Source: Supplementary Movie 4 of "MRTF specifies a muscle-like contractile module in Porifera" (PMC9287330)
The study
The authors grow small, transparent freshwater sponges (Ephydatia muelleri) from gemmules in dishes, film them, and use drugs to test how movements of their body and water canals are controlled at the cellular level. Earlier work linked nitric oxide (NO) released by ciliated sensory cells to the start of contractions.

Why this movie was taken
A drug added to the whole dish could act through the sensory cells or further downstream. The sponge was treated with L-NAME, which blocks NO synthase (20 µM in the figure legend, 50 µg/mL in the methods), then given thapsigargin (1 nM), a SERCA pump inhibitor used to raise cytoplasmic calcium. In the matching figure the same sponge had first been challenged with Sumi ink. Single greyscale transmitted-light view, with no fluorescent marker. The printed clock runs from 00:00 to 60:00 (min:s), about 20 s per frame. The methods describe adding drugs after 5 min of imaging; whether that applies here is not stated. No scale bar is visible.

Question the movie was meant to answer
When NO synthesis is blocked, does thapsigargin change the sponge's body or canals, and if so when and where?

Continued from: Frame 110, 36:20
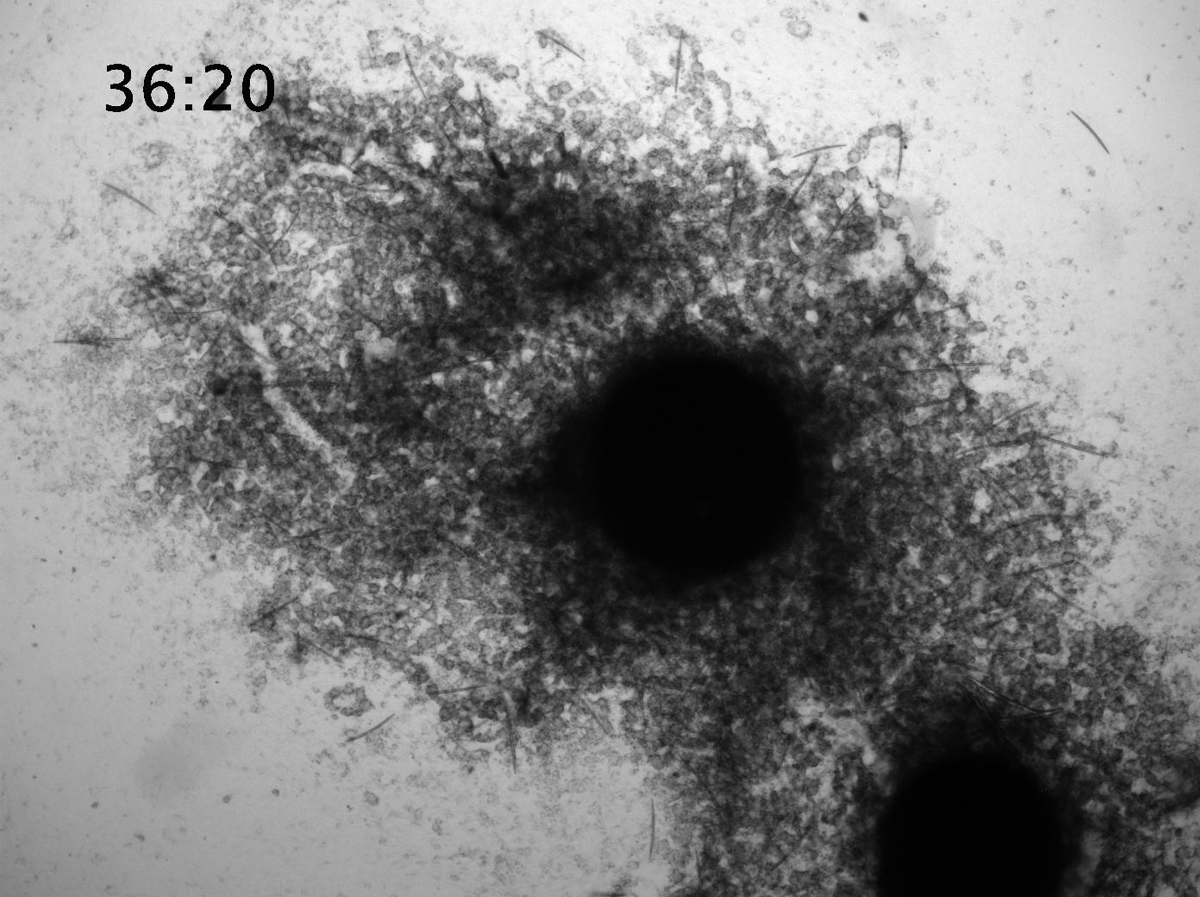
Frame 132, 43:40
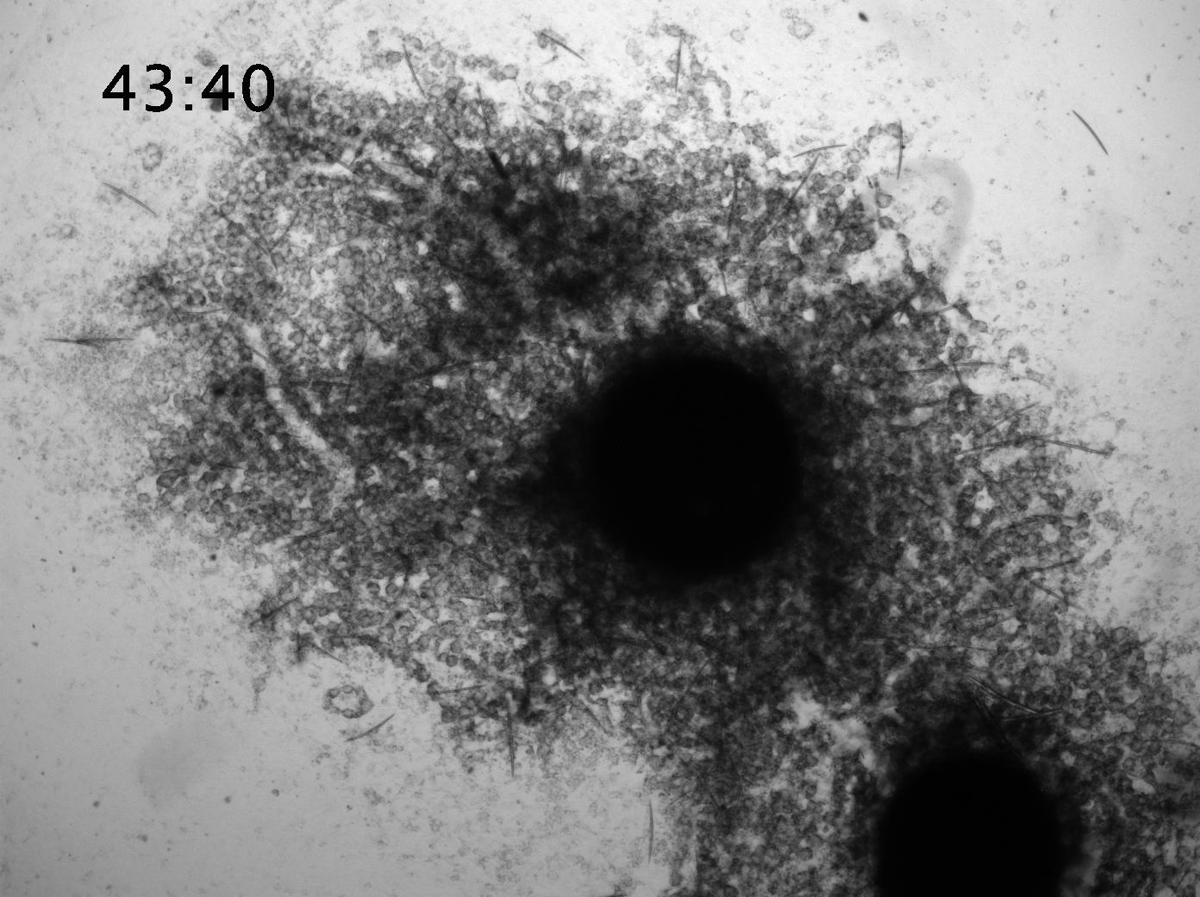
The sponge is refilling parts of its excurrent system, and water is probably being pushed toward the outlet. The translucent lobe at the margin turns from shrinking to growing at about 37:00 and by 43:40 is a rounded, thin-walled finger with a clear interior, between three and four times its area at 36:20. That form favours an osculum inflating under internal pressure, although no opening is visible at its tip. Over the same minutes, faint stretches of the long curved canal return, running inward toward the core, and the canal between the gemmules clears. The flank canal stops thinning.

The pale gaps between chambers do not change together. Some between the two main canals and on the flank side of the first gemmule shrink, but elsewhere around the gemmule the pale area grows, so there is no general tightening of the small spaces like that at the start of the first inflation. Relaxation of canal walls, or resumed pumping into relaxed canals, could explain the filling as well as a second inflation could. The core remains dense and the attached margin holds. If both drugs are present, the contractile tissue can still relax and refill, so neither drug has frozen it.

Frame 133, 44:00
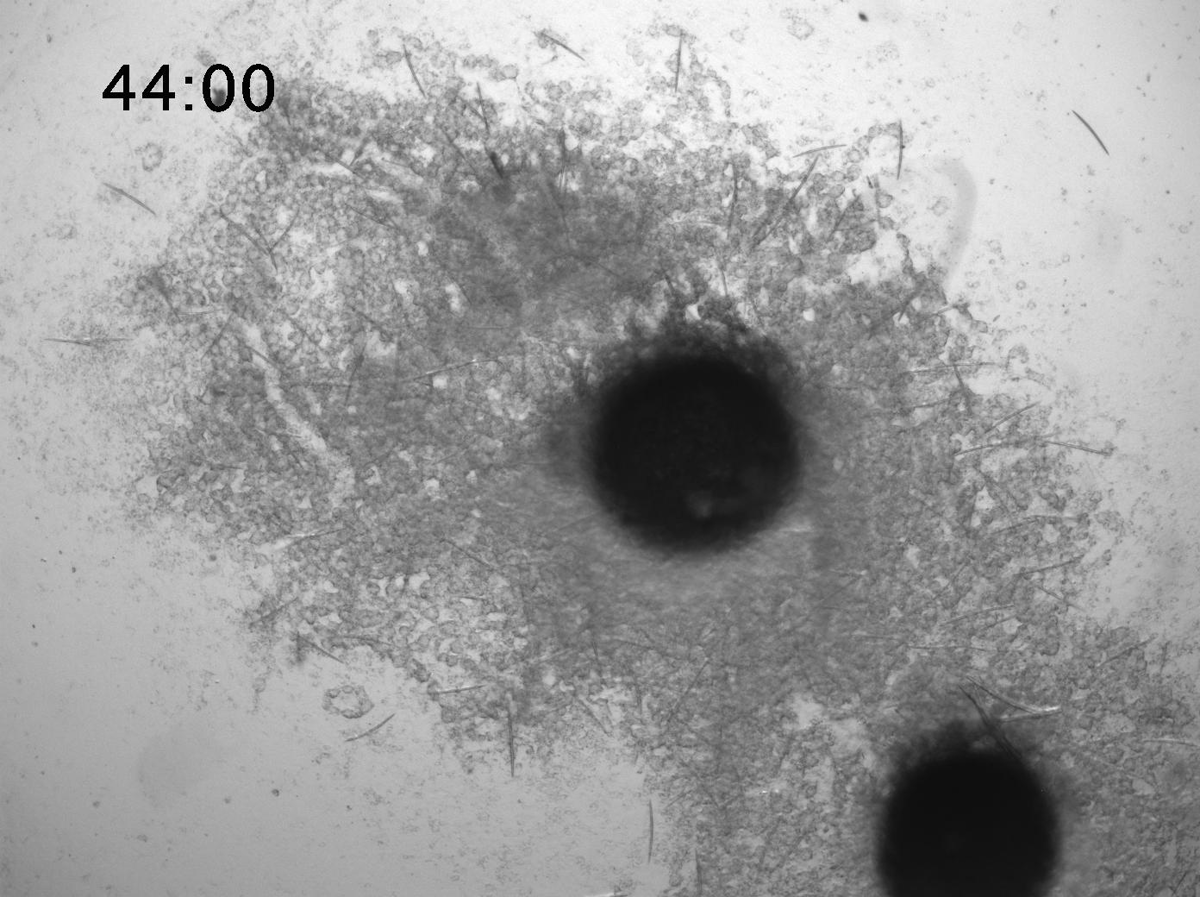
The sponge makes no contraction or relaxation that I can identify in these 20 seconds. Its core looks suddenly thinned, but tissue, gemmule surface and spicules all brighten at once, some spicules now glint, and a highlight appears on the first gemmule. Light is therefore probably now reaching the animal from above or the side. Pinacocytes releasing tension would have moved chambers apart and widened lumens over minutes, as they did earlier; instead the flank canal, the recovering stretches of the long curved canal, the pale gaps and the margin keep their places and widths. The finger-like probable osculum still stands out from the margin, with too little change in its outline to call a response.

Tissue darkness therefore cannot be compared across this point, and some of the "dense core" in earlier notes may have been shading around the thick gemmule as well as compacted tissue. Someone may have disturbed the setup, but no drug addition is visible.

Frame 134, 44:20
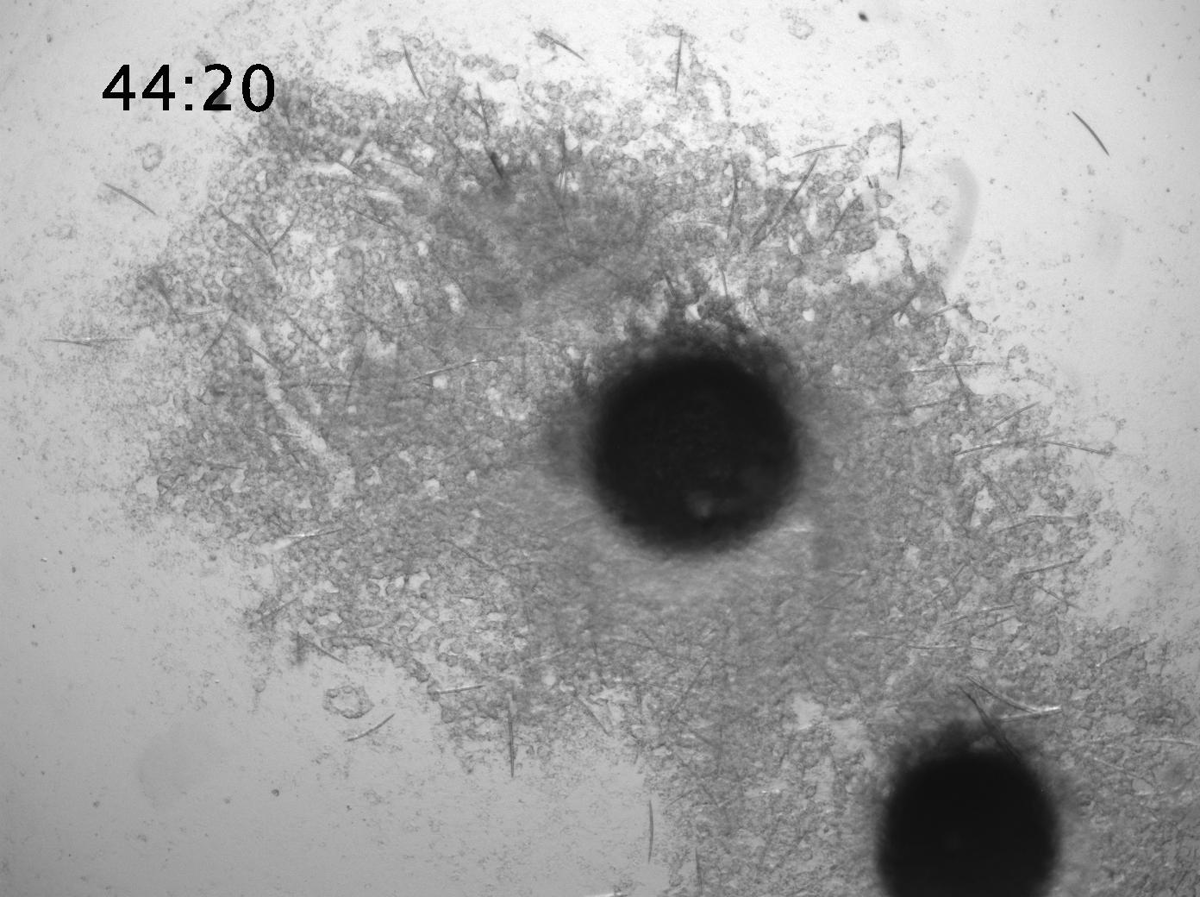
The sponge holds still through these 20 seconds: its pinacocytes make no net squeeze or release that I can see. The flank canal, the returned stretches of the long curved canal and the gaps beside the first gemmule keep their widths, and the finger-like probable osculum keeps its outline. The core pales slightly more, but the gemmule and loose tissue lighten with it and chamber spacing is unchanged, so the lighting is probably still settling and tissue is not thinning.

This says little about the drugs or the disturbance. Earlier in this movie, canals took minutes to fill or narrow, and in other *Ephydatia* work responses to shaking or ink also develop over minutes. Forty seconds without movement therefore rules out only a fast twitch. Whether the canal refilling before 43:40 was the start of a second inflation remains open.

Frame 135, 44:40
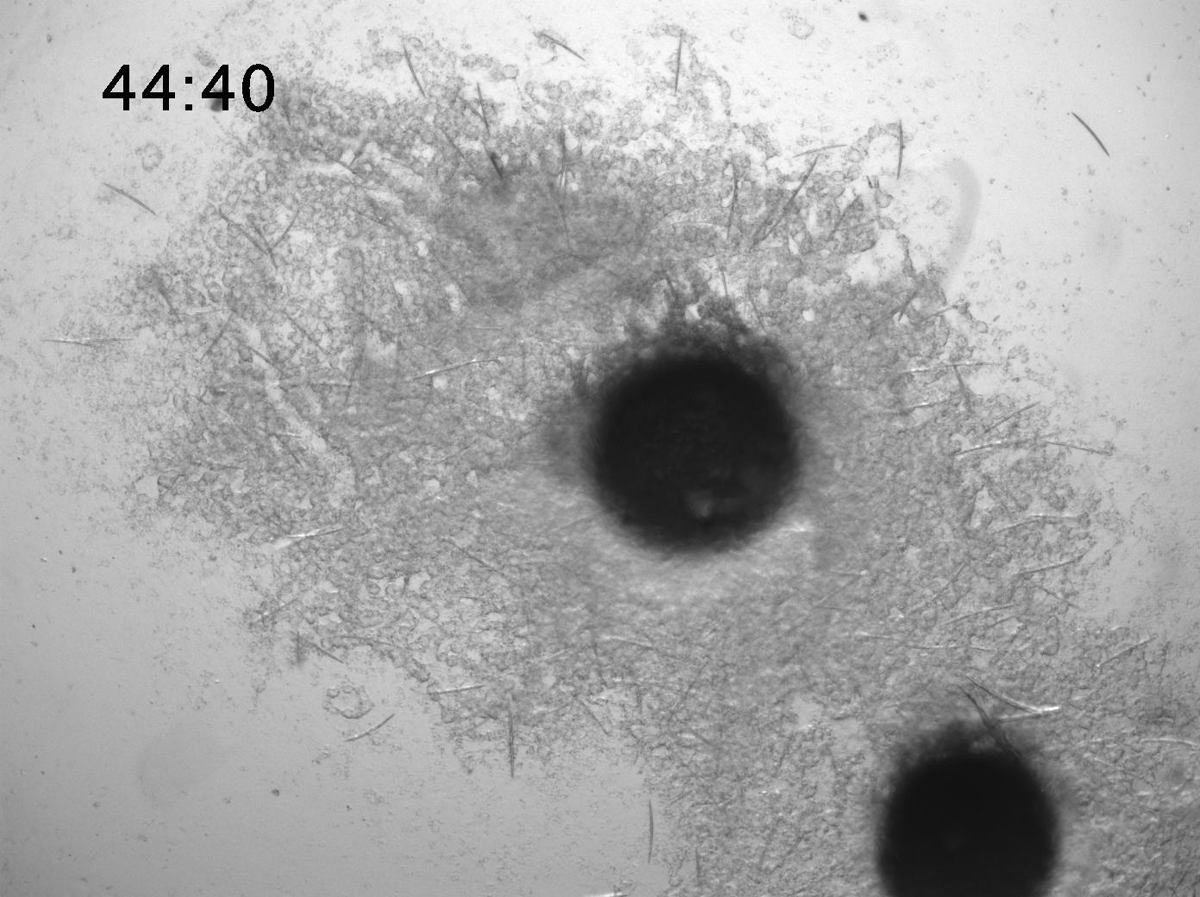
The sponge still shows no clear contraction or relaxation. The gaps between the chambers beside the first gemmule and the flank canal look less pale than 20 seconds ago, which could be read as pinacocytes tightening around them. However, most gaps can be matched one for one in the same places, the canal walls keep their courses, and the chambers move no closer together. The tissue around the gemmule brightens as these lumens dull, and debris lying outside the sponge loses contrast too, so light scattered from the tissue and filling in the contrast is the better explanation.

The finger-like probable osculum continues its slow outward creep, by an amount barely detectable over 40 seconds, so the inflation that was under way at 43:40 has probably not been interrupted. About a minute after the lighting changed, the sponge has made no fast response that I can detect. A slow squeeze cannot be excluded, but fading of lumens alone would not show it while the light is still rising.

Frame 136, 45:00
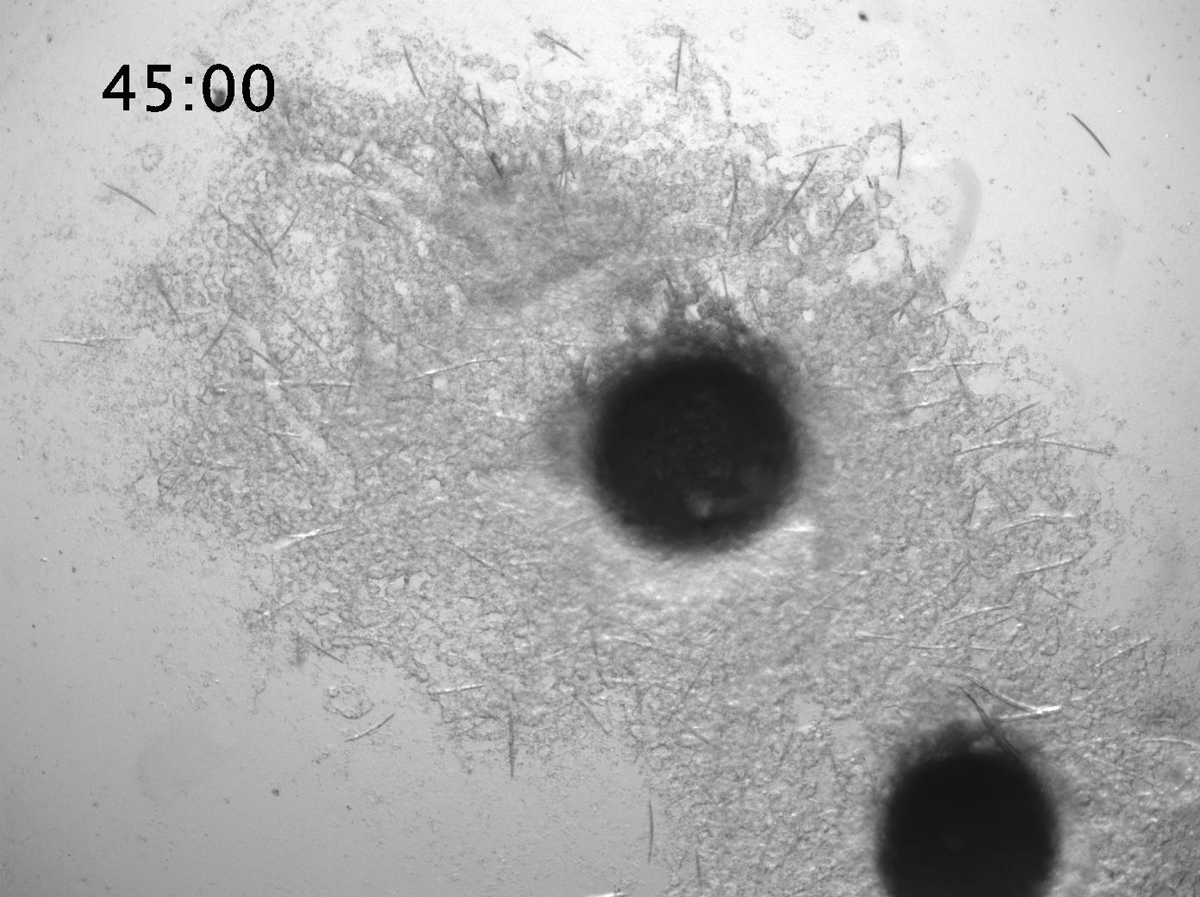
The sponge makes no contraction that I can separate from the changing light. The pale gaps beside the first gemmule fade further and the flank canal becomes harder to trace, which could suggest pinacocytes closing small water spaces. But lumens in every part of the sheet lose contrast together, debris lying outside the animal fades with them, and the chambers neither shift nor crowd. Tissue scatters light arriving from above while a water-filled lumen hardly does, so as this light strengthens the tissue brightens until it matches the lumens, with no squeeze needed. Two openings close to the gemmule stay clear and the same size, which also argues against a general closing.

The finger-like probable osculum keeps creeping outward very slightly, continuing the extension that was under way before the lighting changed. If that is inflation, water is still reaching the outlet, which would be easier with canals open than shut, though no flow is visible. A response to the disturbance or to added drug cannot be ruled out, but nothing here reports one.

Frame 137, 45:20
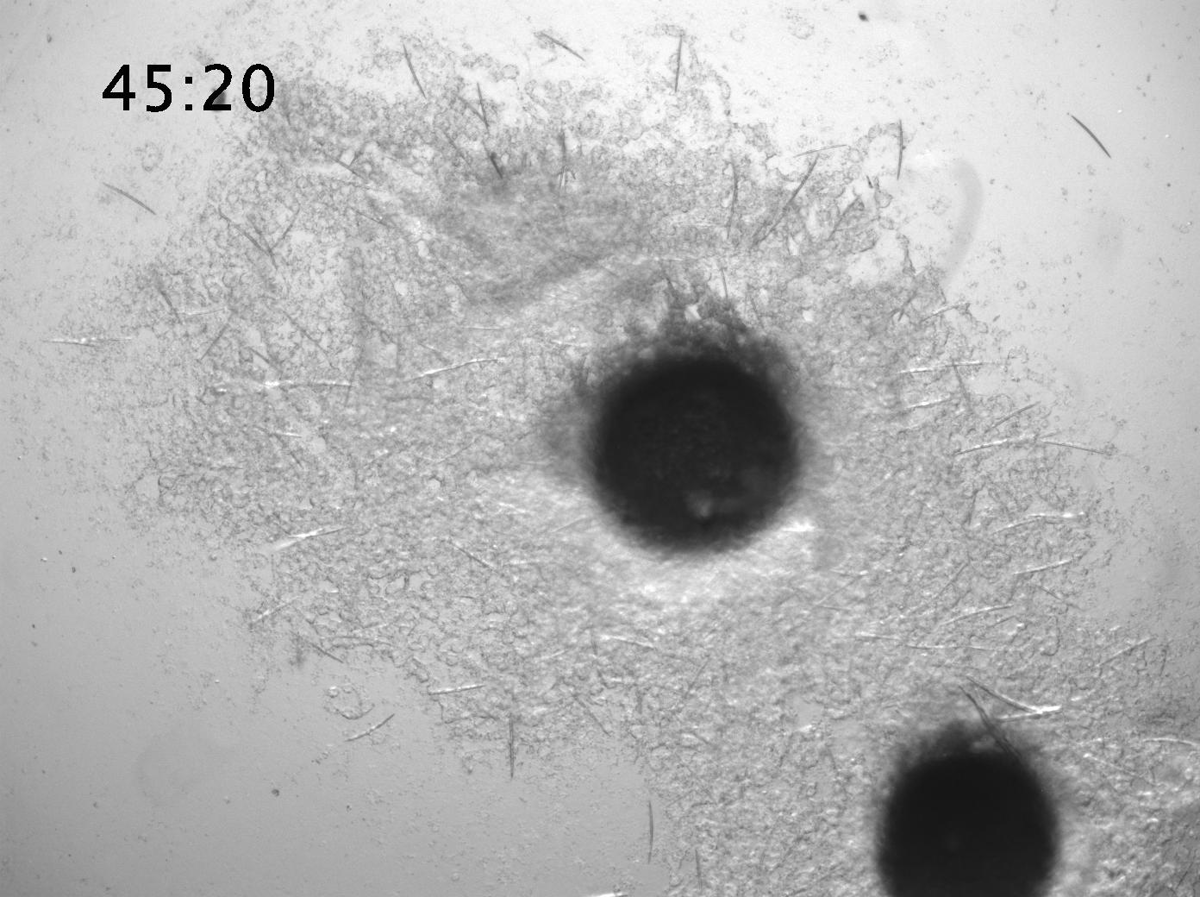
The sponge makes no new contraction or relaxation that I can separate from the changing light. The flank canal becomes still fainter and more broken along its length, which would fit its pinacocytes squeezing it. But tissue beside and below the first gemmule brightens again while chamber outlines lose contrast across much of the sheet, and a pale lumen would also fade under those conditions. The two clear openings beside the gemmule keep their size and the chambers move no closer together.

The one change that does not depend on tissue brightness is small: the outer wall of the finger-like probable osculum has moved slightly farther from the margin since 44:00, while spicules and margin stay put. That fits slow continuing inflation of the outlet. A slow squeeze upstream, driven by rising calcium, could supply the water, but so could ordinary pumping, and these 20 seconds give no independent sign of either.

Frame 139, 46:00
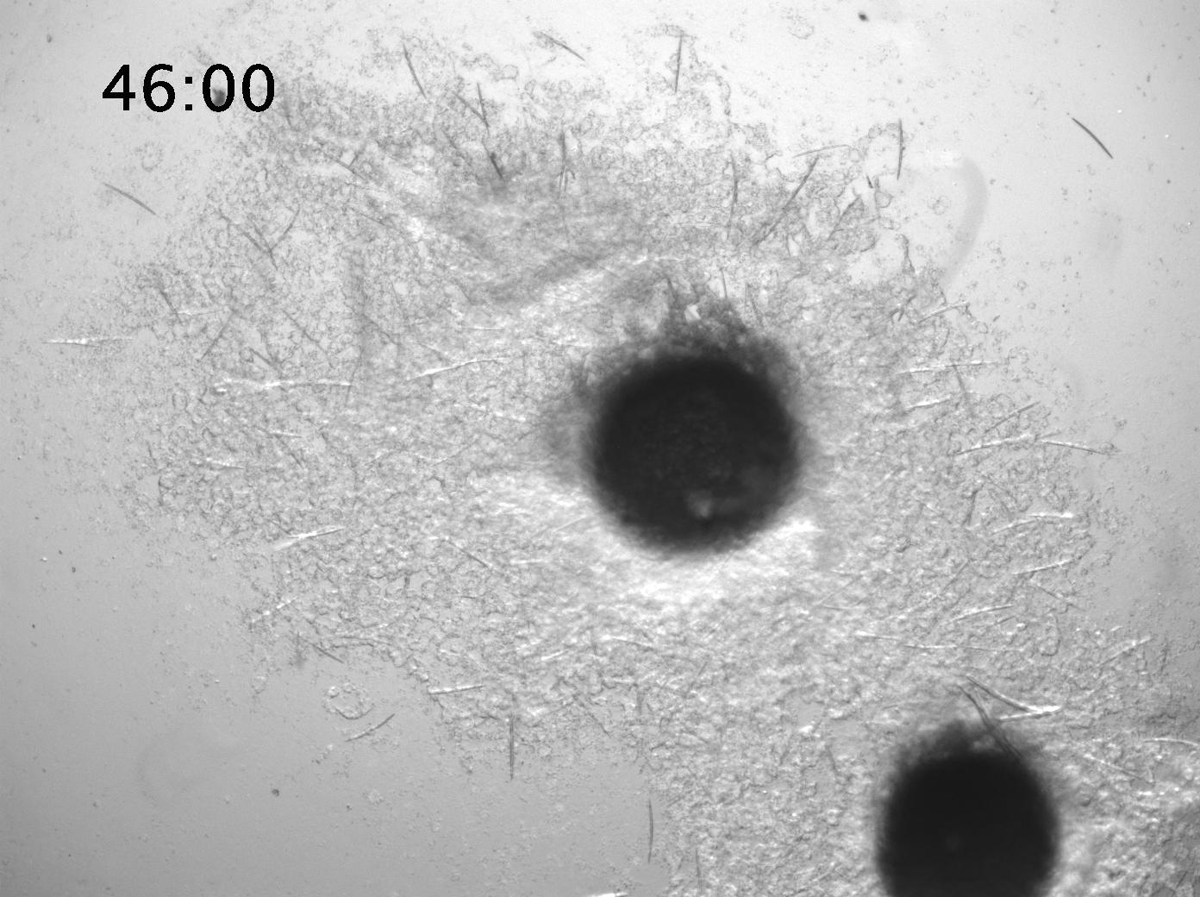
The sponge's probable osculum is slowly extending, while its small water spaces are becoming unreadable. The outer wall of the translucent finger moves steadily outward through 45:40 and 46:00, and loose spicules beyond it and the attached margin do not move with it, so this is probably real inflation of the outlet or a slow change in its tilt. Water pressing into it from the canals would produce this pace, but no flow or opening is visible.

Pale gaps in the outer flank and beside the first gemmule fade into a more even texture, the trace of the flank canal is nearly lost, and a small clear opening beside the tissue over the gemmule is hard to find by 46:00. Spicules stay sharp, so focus is not responsible. The tissue is still brightening, however, and fading affects all regions and the debris outside the sponge, as expected if scattered light is masking lumens. The chambers do not crowd together. I therefore cannot count this as pinacocyte squeezing, and the frames show nothing about calcium or actomyosin.

